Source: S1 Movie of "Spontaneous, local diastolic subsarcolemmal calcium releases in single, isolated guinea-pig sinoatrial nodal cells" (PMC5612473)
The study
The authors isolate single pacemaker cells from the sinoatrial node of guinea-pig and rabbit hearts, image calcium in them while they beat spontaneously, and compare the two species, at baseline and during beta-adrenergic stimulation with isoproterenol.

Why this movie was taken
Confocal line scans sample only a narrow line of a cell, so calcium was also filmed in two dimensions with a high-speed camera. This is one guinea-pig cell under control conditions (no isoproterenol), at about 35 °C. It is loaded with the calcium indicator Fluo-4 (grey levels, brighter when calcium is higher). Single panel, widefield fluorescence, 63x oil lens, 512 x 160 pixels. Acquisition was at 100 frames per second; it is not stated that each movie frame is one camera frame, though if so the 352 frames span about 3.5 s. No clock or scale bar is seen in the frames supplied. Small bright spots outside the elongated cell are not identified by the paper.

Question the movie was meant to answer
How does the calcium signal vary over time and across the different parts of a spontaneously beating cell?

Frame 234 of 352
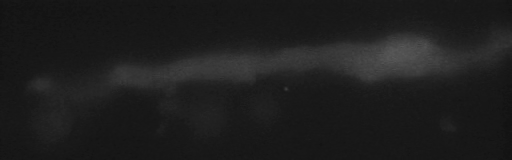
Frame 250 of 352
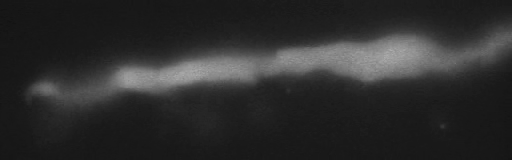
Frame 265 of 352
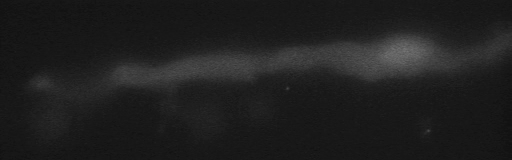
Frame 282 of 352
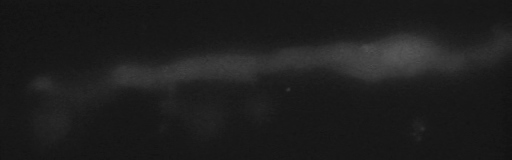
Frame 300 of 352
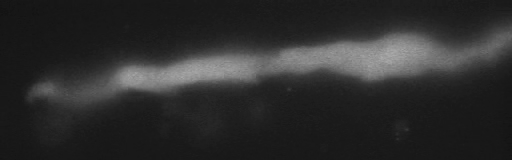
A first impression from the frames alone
The favoured corner release can be absent, or come early and fade, with little change in beat interval. By the notes, the corner does not visibly lead the sixth beat (frames 239-244), yet the beat comes on schedule at about 49 frames. Before the seventh it fires at 286-289 and has faded by 291 (frame 291 shows no bright corner), yet the beat follows at about 50 frames, the longest interval. Established models let local release speed late depolarization through the exchanger. Here the brightest single site looks neither necessary nor sufficient for timing, suggesting that summed release over many sites, or membrane currents, sets it. With seven intervals this is suggestive only.

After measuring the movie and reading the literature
A favoured calcium spot can skip a heartbeat
In a beating pacemaker cell the spot that most often leaks calcium just before a beat is sometimes silent and sometimes fires early and fades, and the beat still comes; the paper already plots this, and the movies are too short to say whether the spot nudges the timing.

Before each beat, heart pacemaker cells release small puffs of calcium beneath the membrane. The sodium-calcium exchanger turns this into inward current, which can hasten the next beat. The question was whether the favoured puff site here, the lower corner beside the swelling, must fire for the beat to come on time.

First, the limits. There is no voltage, no intervention at the corner, and seven intervals. A power estimate says an effect smaller than about 2.6 frames (26 ms) would be missed. So timing cannot be settled with these movies.

The observation itself holds. Against noise under 0.01, the corner's excess before beats 2 to 8 is 0.01, 0.09, 0.32, 0.57, 0.065, 0.37 and 0.24. The sixth beat's value is ordinary: 41% of same-size patches exceed it. Before the seventh beat the corner starts at frame 285, peaks at 288 and has largely fallen by 291; the upstroke comes at 293.8. Those intervals are 49.05 and 50.12 frames, in a set from 47.2 to 50.1. The corner is weak or silent in 3 of 7 cycles.

Across all six movies and three cells, the dominant site was silent in 12 of 54 cycles and a beat still followed; it happened in 5 of 6 movies and not in S6. So no single site was required in these cells. Other sites were active meanwhile: the right-hand process leads the sixth beat.

Whether the site shifts timing is open. At baseline, site amplitude and interval are uncorrelated in three control movies. With isoproterenol, one movie goes the other way: in S4, louder release goes with shorter interval (rho -0.64, p 0.03, not corrected for six tests), and S2 leans likewise (rho -0.43, p 0.14). This counts against reading the corner as irrelevant. 'Not sufficient' rests on one cycle.

The proposed alternative, that summed release sets the time, is untested. Whole-cell release area and onset do not predict interval significantly in this movie, and a near-perfect onset correlation in S2 is nearly all arithmetic.

The result is ordinary. Fig 7B, ROI3, plots this corner, with no separate bump before one beat and an early, fading bump marked LCR3 before the next. The Methods say not every location releases calcium each cycle. In rabbit, earlier work with voltage and 2D imaging showed that individual releases vary while their average timing predicts the cycle (PMC3695077). What remains is a per-site test, which needs hundreds of beats with voltage.

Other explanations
1. The site does affect timing, by less than about 26 ms. Not excluded in S1, and S4 (rho -0.64) and S2 (rho -0.43), both with ISO, lean this way. About 50%.

2. Membrane currents alone set timing and late release merely accompanies depolarization. Not excluded without voltage; about 15%. In guinea-pig cells ryanodine lengthens the cycle but beating goes on (PMC4062511), so release matters to rate but is not the only driver.

3. Corner release before beat 6 was hidden or out of focus. Unlikely (about 7%): widefield collects out-of-focus light and the corner is seen in the same place before beats 5, 7 and 8.

4. Repeated frames, compression or noise. Excluded for beat 7 (excess 0.37 against noise about 0.005). Block compression is visible at frames 242 and 292, but away from the corner.

5. A slow trend (intervals lengthen from 47.2 to 50.1, then 48.8), from dye exposure or temperature, explains the long seventh interval. Plausible, about 35%; not tested.

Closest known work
Nearest: PMC3695077 (opened), rabbit SA cells, 2D camera with some voltage. Same: each LCR varies in time, some end before the beat, and the mean period of the whole ensemble predicts cycle length. Differs: rabbit, voltage recorded; the passages read follow no single named site. What is left as new is only the per-site comparison with interval in guinea pig, and it is inconclusive.

PMC5612473 (source, opened): same cell and corner plotted; no per-site interval test.

PMC5500000 (opened): rabbit and guinea-pig LCR software with a 'hot spots' display; LCRs die out or merge into the transient. No per-site link to interval in the passages read.

PMC4062511 (opened): guinea-pig cells; ryanodine lengthens the cycle without significantly changing its variability. No site imaging.

PMC4373508 (opened): review arguing that spark-like events are not essential. PMC4322845 (abstract only): BAPTA stops guinea-pig SA cell firing.

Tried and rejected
Whole-cell 3%-rise time as a predictor in S2: r=0.986, but shuffled lead times give 0.975 (95th percentile 0.984), so almost all of it is arithmetic; the small remainder is not interpreted. In S1 the same shuffle gives 0.74 and 0.62 was found.

Searching all patches for one that predicts interval: best |rho| 0.93 in S1 from 182 patches, permutation p 0.33; S2 p 0.07, S3 0.53, S4 0.51, S5 1.00, S6 0.18. No site stands out.

Fractional area active before the beat: r=-0.60, p 0.15. Right process amplitude vs interval: rho 0.36, p 0.43.

The upper notch was first considered as the 'corner'; frames 286-289 identify the lower one. An earlier draft of this report said an effect of only a few milliseconds could be hidden; the power estimate corrects that to about 26 ms.

